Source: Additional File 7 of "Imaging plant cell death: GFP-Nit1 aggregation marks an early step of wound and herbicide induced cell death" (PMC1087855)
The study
The authors film living Arabidopsis seedlings carrying GFP-tagged markers to describe what happens inside plant cells during cell death, after wounding or after treatment with benzonitrile herbicides.

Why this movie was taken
It is part of the herbicide series, made for comparison with wounded cells. It shows epidermal hypocotyl cells of an agarose-mounted seedling of line Q4, in which GFP is fused to a predicted membrane protein and labels ER membrane (greyscale, single panel). The marker shows the tubular ER network and fusiform bodies, normally cigar-shaped accessory structures of the ER. Confocal z-series were taken every 120 s; chloroxynil was added after the first three, to a final 500 µM. There are 25 frames, probably one per z-series (about 48 min in all, if so). Frames are probably brightest-point projections, but this is not stated for this file. No clock or scale bar is visible in the first and last frames.

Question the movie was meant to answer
Do the shape and movement of the ER-labelled structures change after chloroxynil is added, and if so, how and when?

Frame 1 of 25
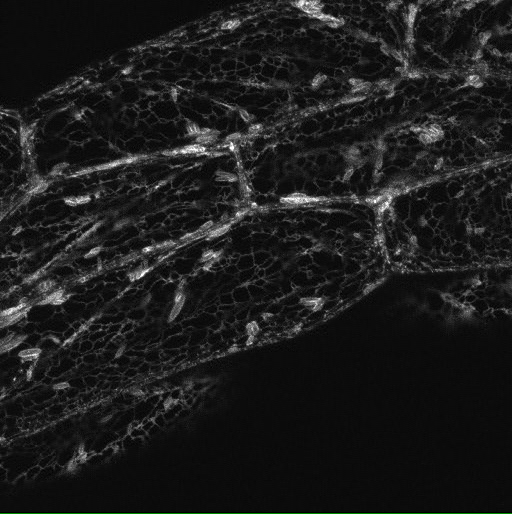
These hypocotyl epidermal cells are alive and untreated, with their ER in its normal open form; chloroxynil comes only after the third z-series. In such cells a large vacuole presses the cytoplasm into a thin layer against the wall. Q4-GFP marks the ER membrane there as fine tubules joined at three-way junctions into polygons across most cell faces. Brighter bands follow the side and end walls, where the cortical layers of neighbouring cells are seen nearly edge-on. Long straight streaks within cells are probably ER drawn along actin bundles or cytoplasmic strands.

The spindle- and rod-shaped bodies, single or clustered, are fusiform bodies. Several have a bright rim and dimmer core, as expected of a membrane marker surrounding a protein-filled lumen; in other work on Arabidopsis, these bodies store a β-glucosidase thought to serve in defence (PMC3498303).

In healthy plant cells, myosins on actin keep the network remodelling and probably carry the bodies along, which costs ATP. The related hydroxybenzonitriles bromoxynil and ioxynil uncouple mitochondrial ATP synthesis (PMC4538370) and block photosystem II, and chloroxynil probably acts alike, so the experiment tests whether ER shape and movement survive that insult. The intact meshwork and slender bodies give the baseline shape; a single frame cannot show movement.

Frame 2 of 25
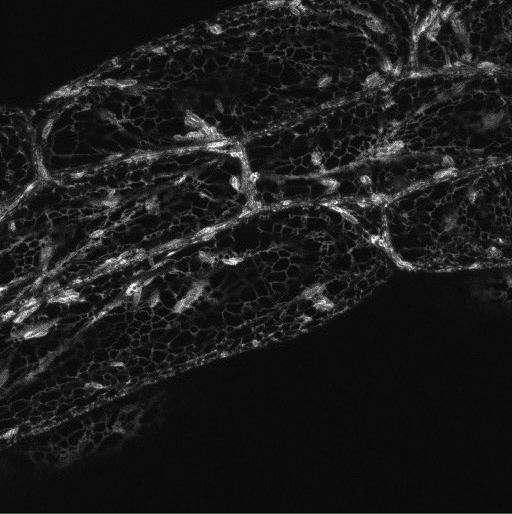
The untreated cells are still rearranging their ER without changing its form, as expected of energised cytoplasm. Between these two z-series, probably about two minutes apart, many fusiform bodies have changed place. The single body along the side wall beside the central end wall is gone, bodies have gathered on the opposite side of that wall junction, and others now line the outer edge of the uppermost cell. A thick ER-rich band now crosses the middle cell where mostly fine mesh lay before, probably a cytoplasmic strand newly formed or moved into the imaged depth. Few polygons can be matched one to one, so tubules have probably slid, fused and branched, most likely drawn by myosin along actin.

The walls have also shifted slightly and some cell edges look different, so tissue drift or a change in depth accounts for part of this. The interval is too long to trace individual bodies or give speeds. Open mesh and slender bodies persist, so the pre-herbicide baseline is shape preserved while positions turn over.

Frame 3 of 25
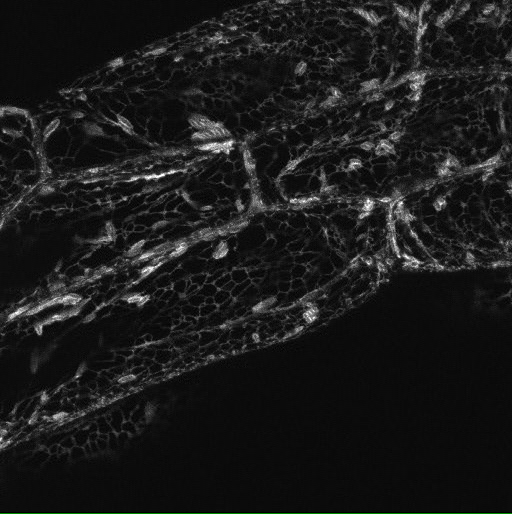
The still-untreated cells keep streaming, giving a third view of energised cytoplasm before chloroxynil is added. The ER-rich strand that crossed the middle cell is gone from that position, and a curved strand now loops beside the central end wall. In the neighbouring cell, a bright streak lies along the upper side wall where the ER was thinner. Such turnover is expected if actin bundles regroup while myosins draw ER and bodies along them.

Not everything moves equally: a group of fusiform bodies stays near the central wall junction, perhaps tethered or crowded in the thicker cytoplasm there. Its comb-like stripes are most simply read as slender bodies packed side by side, since similar stripes were already there in both earlier views; a moving body caught several times in one z-series should not leave the same pattern in place.

The ER mesh remains open and most single bodies slender, while few bodies hold their place from one view to the next. Later rounding or loss of movement must be judged against this baseline.

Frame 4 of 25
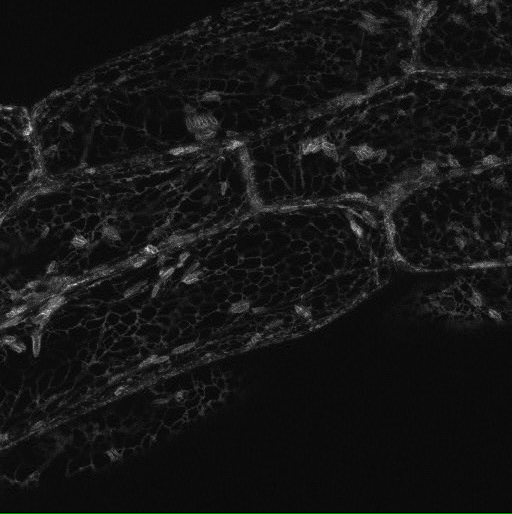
The cells are now in the first z-series after chloroxynil was added, if each frame is one z-series, and their ER has not yet collapsed. Q4-GFP still outlines open polygons, and most single fusiform bodies remain slender. Cytoplasmic rearrangement also continued across the interval: the curved strand beside the central end wall is gone, and that cell now has two clusters of bodies near its middle, with fine straight tubules running from one toward the side wall. Only about one body in ten holds its place from the last view, no more than before the drug.

Some of this turnover could predate the drug. Early persistence of motility would fit a drug still diffusing through agarose and cuticle, or ATP not yet depleted. The comb-like group above the wall junction is now more compact but keeps its stripes, as a stack of parallel bodies would.

The marker is dimmer throughout, and ER has come into view beyond the lower cell edge, so shifted focus from adding the solution probably explains the dimming better than loss of ER.

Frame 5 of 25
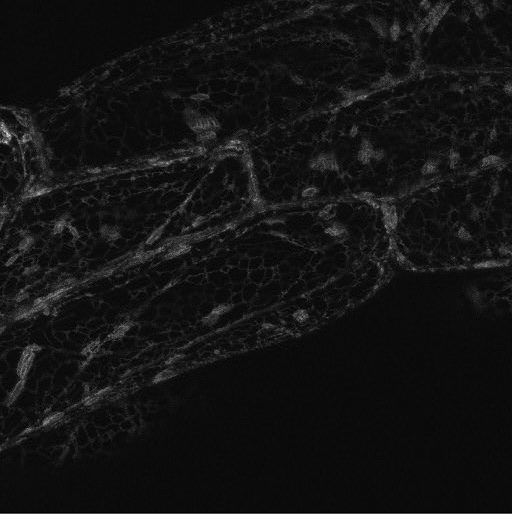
The cells are still moving their ER and have not visibly succumbed to chloroxynil in this second probable post-addition frame. The clearest transport is in the lower cell, where a bundle of long parallel bodies now lies near its left end, in a place it did not occupy one view earlier. In the same cell, the group near the upper side wall has dispersed or moved out of view, and others lie in line along a faint oblique strand. Left of the central end wall, an ER-rich strand now runs obliquely between the side walls with a slender body at its lower end. Such alignment suggests that actin bundles and myosin still have enough ATP to work, though motion is inferred from changed positions.

Turnover is uneven: the comb-like group stays, and of the two clusters beyond the end wall one holds its place while the other has shifted, so local tethering is possible. Slightly more bodies keep their places than before, which may be a first hint of slowing.

Polygons persist but are fainter, at least partly because focus shifted. A few bodies toward the right end of the lower cell look oval or round; this could be early swelling, but slender bodies viewed end-on would look similar, and many elsewhere remain elongated.

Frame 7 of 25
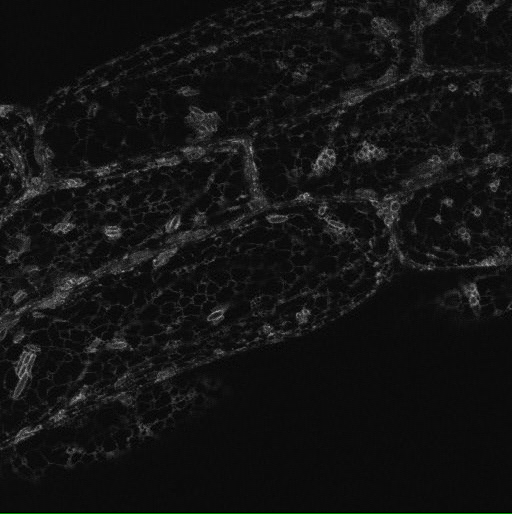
The cells are now losing ER motility, with the first signs of a change in ER form. About two in five fusiform bodies already held their places between the last view and the one after it, and about half did so across the latest interval, against one in ten before the drug. Several bodies in the lower cell and left of the central end wall still shifted at first, while the long bundle in the lower cell did not. The tubular mesh slowed too, its polygons becoming matchable from one view to the next. The oblique ER strand thinned to a remnant, and streaks along the side walls became broken and beaded. Chloroxynil has probably depleted ATP for myosin, or disrupted actin; in Arabidopsis seedlings other uncouplers impair Golgi motility within 3–10 minutes and actin dynamics by 10 (PMC4899852). This marker cannot distinguish the causes.

Many bodies now show crisp Q4-GFP rims, as expected if they no longer move during each z-series, although better focus may contribute. Many remain slender, but in the cells right of the central end wall both clusters are now packed rings. Rounding therefore seems to begin unevenly between cells, though end-on views remain possible. ER polygons persist, so the network has not collapsed.

The comb-like group begins to resolve into separately outlined bodies.

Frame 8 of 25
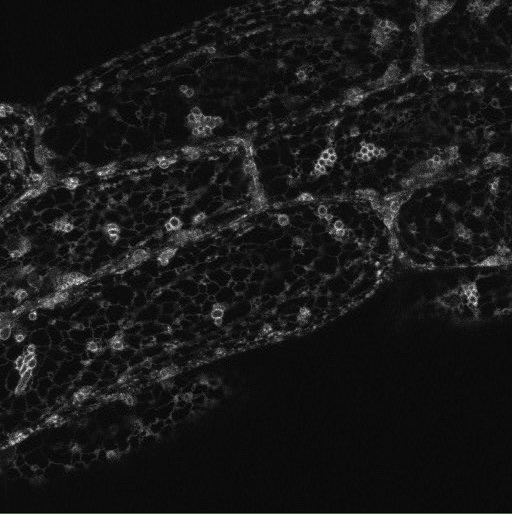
The fusiform bodies are now rounding up in place, the clearest change of form since chloroxynil was added. In the cell left of the central end wall and the cell below it, bodies that were slender one view ago are now rings at nearly the same sites, some with smaller rings attached. Bodies lying at different angles changed together, so end-on viewing, which I had kept open, no longer explains most of it. Cells to the right already had rings, so timing varies between cells; the lower-left cluster is caught half-way, with some bodies round and others still elongated.

The bodies became shorter as well as wider: one isolated spindle, about two and a half times longer than wide, became a sphere roughly 1.6 times its former width. Relaxation of shape therefore accounts for much of the change, although modest swelling is not excluded. Probably whatever held the spindle shape, such as cytoskeletal tension or ordered lumenal protein, has failed, letting the membrane relax toward a sphere; ATP loss or altered ions or pH could cause this.

Polygonal ER persists and is brighter, perhaps partly from focus, while most bodies and clusters keep their positions, consistent with arrested motility.

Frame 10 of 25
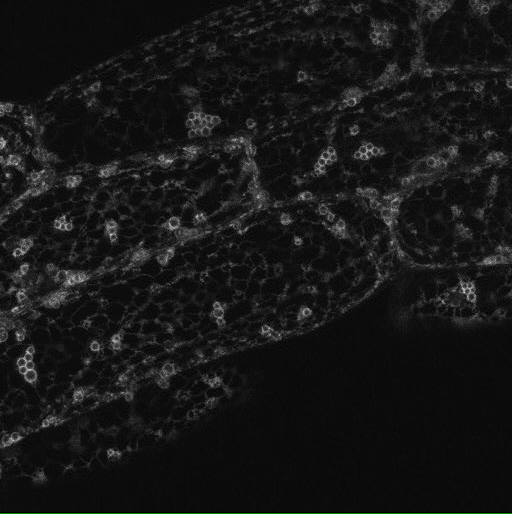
The fusiform bodies are finishing their relaxation into spheres while staying almost where they stopped. In the lower-left cluster, the last clearly elongated body became a ring within one interval, then held that shape. It is now the cluster's largest ring, a little under half as long as the rod it replaced and about twice as wide. Those proportions fit an unchanged membrane area drawn into a sphere, which would take up some extra volume; the rod's width is too uncertain to tell this from rounding at constant volume. Shape loss, once begun in a body, can be complete within about two minutes if each frame is one z-series.

Neighbouring rings remain separate where they touch, so the bodies have not visibly fused into one compartment. Their clusters keep nearly the same arrangement, and almost nine in ten bodies hold their places across the latest interval, which strengthens the case for arrested transport, probably from failing ATP supply or actin.

The ER mesh has nearly stopped as well: its polygons match closely from one view to the next in every main cell. It is somewhat dimmer, but bodies and mesh faded together, so focus or bleaching explains this better than loss of tubules.

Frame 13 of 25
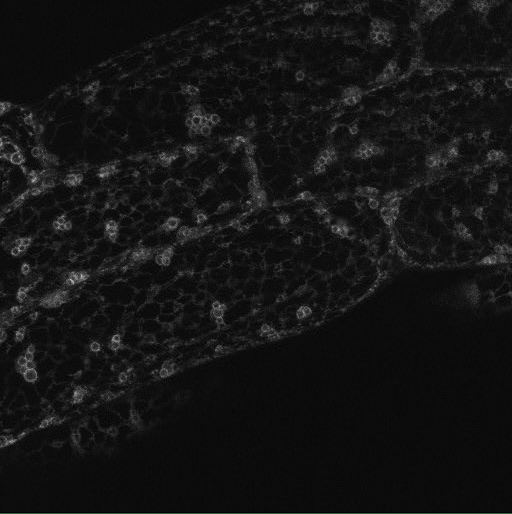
The cells have settled into an arrested state: their fusiform bodies remain spheres and their ER stays nearly static. The lower-left cluster keeps its arrangement and its largest ring barely changes size, so relaxation appears complete there, without continuing swelling or visible fusion.

In the lower cell, several large ER polygons beside the clusters can be followed across successive views, unlike before treatment, when few could be matched. Tubules have therefore largely stopped sliding and rebuilding, as expected if myosin lacks ATP or actin tracks have failed. In other plant cells, disrupting actin with latrunculin likewise leaves a relatively static network (PMC5216105), so upkeep of the mesh needs less continuous pulling than its movement does.

Q4-GFP is dimmer, but cells at the tissue margins dropped out abruptly midway, pointing to a focus shift, perhaps with bleaching, rather than sudden ER breakdown.

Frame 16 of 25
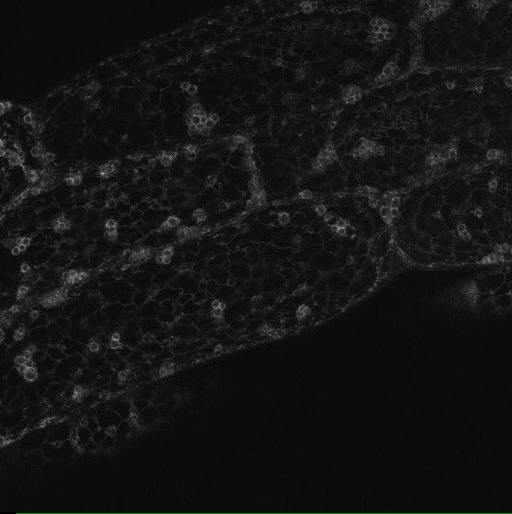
The cells remain arrested, with no sign of recovery and no collapse of the ER. In the lower-left cluster the largest ring keeps its size and place, and most other spheres stay at their sites, so rounding looks like a stable endpoint rather than a step toward swelling or bursting. Spheres in contact still keep separate Q4-GFP rims. Fusion between ER membranes normally uses GTP-driven proteins, so failing nucleotide supply might contribute, but the bodies may simply not be prone to fuse.

Large ER polygons in the lower cell can still be matched, though thinner and fainter. The cell beyond the lower edge shows its polygons more clearly than before, and rings at the far right sharpened while other clusters blurred. These opposite changes came mostly in one step, so a focus shift, perhaps with slight tissue movement, explains them, along with the few rings that seem rearranged or lost, better than renewed transport or ER breakdown.

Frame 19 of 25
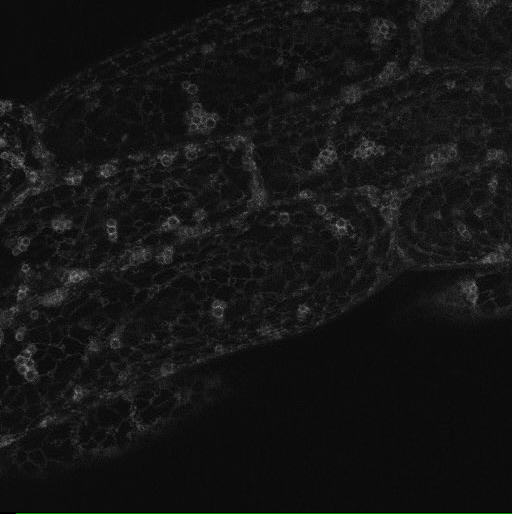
The cells still hold their fusiform bodies as arrested spheres, with no return to spindles, no bursting and no clear fusion. Most clusters stay at their sites, and touching spheres keep separate Q4-GFP rims, so the rounded state has lasted several more z-series.

The ER remains as static as the bodies. Its polygons match across these three intervals at least as well as in any earlier stretch, and in the lower cell a group of large polygons between the lower-left cluster and the neighbouring rings is now unusually clear. No body clearly travels, so nothing shows streaming restarting. Faint oblique streaks there and left of the central end wall, and concentric arcs at rounded cell ends, are probably cortical ER cut at successive depths rather than new strands.

Depth changes explain the rest: a single ring in the lower cell blurs progressively in place, clusters right of the end wall sharpen, and more mesh appears in the cell beyond the lower edge. The largest ring's slightly smaller outline in the lower-left cluster is therefore probably an off-centre section, not shrinkage.

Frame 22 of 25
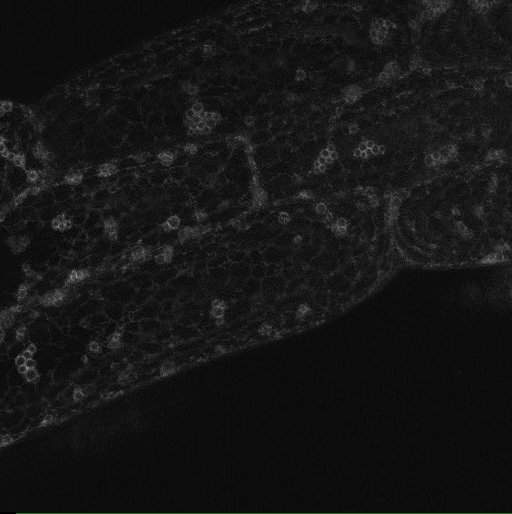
The cells remain arrested, their fusiform bodies held as stable spheres and no streaming resumed. Right of the central end wall, two clusters resolve into closely packed rings at the sites they occupied before. Q4-GFP still outlines each body around a dark core, so the bounding membranes look continuous, without clear fusion or bursting even where bodies press together. What holds them together is unknown; adhesion, shared ER connections or simple crowding with no transport to separate them are all possible.

The ER tubules still form a faint mesh in the lower cell and left of the end wall, but a patch beside the lower-left cluster has emptied: the large polygons there faded over these views while the cluster's small rings sharpened. The same pairing of sharp rings and empty patch was seen just after rounding, and polygons filled the patch later, so the mesh and the rings probably lie at different depths; local tubule loss cannot be excluded. The two cells beyond the lower tissue edge vanish together in the last interval, which a focus shift explains better than simultaneous cell death; it probably also sharpened some clusters, blurred others and dimmed the mesh.

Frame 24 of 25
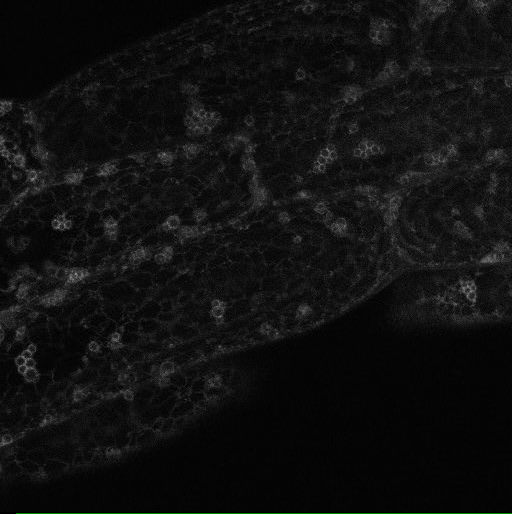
The cells are still arrested, and those beyond the lower tissue edge were not dead: both return together within one interval, with polygonal ER and, in the right-hand cell, a packed cluster of spherical bodies that keeps its shape into the next view. Cells could hardly rebuild all that so quickly, so their disappearance was a focus shift, as I suspected.

Fusiform bodies throughout the main cells stay as rings at their previous sites. The lower-left cluster keeps its arrangement, its members still separate, so rounding has neither reversed nor progressed to bursting or clear fusion. The patch beside it remains empty of visible tubules, while polygons persist farther along the lower cell and left of the end wall. With the cluster's rings so sharp, the cortical mesh over that patch is probably outside the imaged depth, but its loss cannot be ruled out. Curved ER streaks now appear near the left end of the side wall between the two lower cells; one view cannot separate local rearrangement from changed depth.

About 40 minutes after chloroxynil, if the timing holds, the membranes remain organised although transport has stopped. This marker cannot show whether the cells could recover.

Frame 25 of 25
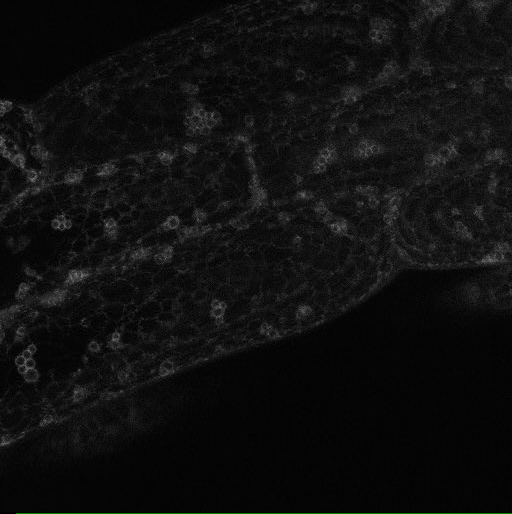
The cells end the movie still arrested, with their fusiform bodies as separate spheres and their ER largely in place. The lower-left cluster and the packed groups right of the central end wall keep their sites and arrangement. Polygons remain over much of the lower cell and the cell left of the end wall, though not in the patch beside the lower-left cluster. The cells beyond the lower tissue edge fade again, the right-hand cluster leaving only haze at its former site, as expected from another focus shift rather than sudden death. The curved ER streaks I noted last time are mostly gone too, so they are better read as a depth effect than renewed movement.

If the timing holds, motility failed progressively within roughly 8 minutes of chloroxynil, most visible rounding followed within about 4 more, and this state lasted some 30 minutes. Failing ATP supply is a plausible cause of the arrest, but neither ATP nor actin was measured. Imaging alone is a less likely cause: in the study's wounding movie of the same line, a neighbouring petiole cell keeps rearranging its ER through 30 z-series at the same interval, though its illumination may have differed.

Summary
Living hypocotyl epidermal cells keep their ER in constant motion: in other work, myosins on actin drive ER remodelling in the thin cytoplasm around the vacuole (PMC4033215). Before chloroxynil (frames 1–3, about 0–4 min if each frame is one z-series), Q4-GFP showed an open polygonal mesh and mostly slender bodies, only about one in ten of which held its place between views. Rearrangement continued in frames 4–5 (about 6–8 min). Two in five bodies held their places between frames 5 and 6, half between 6 and 7 (about 12 min), and almost nine in ten by frame 10 (about 18 min), while the mesh slowed in parallel. Bodies in cells right of the central end wall were already round in frame 7; most elsewhere became rings in place in frame 8, and nearly all by frame 9 (about 16 min). The spheres then kept their sites to the end (about 48 min), without clear fusion, bursting or recovery. ER polygons dimmed but persisted where focus allowed. Failing ATP supply or actin tracks could explain the arrest, and loss of mechanical or lumenal support the rounding, but none was measured.

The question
Yes, both shape and movement change after chloroxynil. Movement starts to fail first: turnover is still high through frame 5, then drops progressively from frame 6, about 6 minutes after the last untreated view. Fusiform bodies turn from spindles to spheres mainly in frames 7–9, overlapping the end of the slowing, and stay so through frame 25. The tubular mesh becomes nearly static but remains polygonal, as frames 13 and 19 show best. In the study's wounding movie of the same line, by contrast, the tubular network of a dying petiole cell broke into vesicles by about frames 18–22.

The movie answers clearly for the bodies' shape and partly for movement, because two-minute sampling gives no speeds or paths. Focus shifts and dimming obscure the mesh, and one patch beside the lower-left cluster lost its visible polygons late on, probably through depth. There is no solvent control, so it cannot prove that chloroxynil was the cause; a neighbouring cell in the wounding movie kept moving its ER through 30 such z-series, which makes imaging stress alone less likely.

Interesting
1. Neighbouring cells respond at different times. Bodies right of the central end wall were rings in frame 7, when those left of it and below were still spindles, yet the mesh slowed at about the same time in all of them. Uptake or energy reserves could differ between cells. Confidence is fairly high for earlier rounding; earlier arrest is not supported. Faster imaging with an ATP sensor and an actin marker would test this.

2. Spheres stay packed for some 30 minutes without visible fusion. Adhesion, shared ER connections or stalled transport could hold them. Confidence is high that the clusters persist, low about the cause. Photobleaching a labelled lumen would test continuity, electron microscopy would show contacts, and drug washout would show whether clusters disperse.

3. Bodies lose their shape while ER polygons survive, so the two probably depend on different supports. Rod and sphere sizes fit a roughly constant membrane area, which would mean some gain in volume, but the rods are too narrow to measure this well. Uncouplers also acidify the cytoplasm of Arabidopsis cells (PMC4899852), so pH may matter as well as ATP. Confidence is fairly high in the contrast, low in the mechanism. Comparing latrunculin, ATP depletion and pH or calcium changes, with a lumenal marker and volume measurements, could separate lost tension from altered contents.

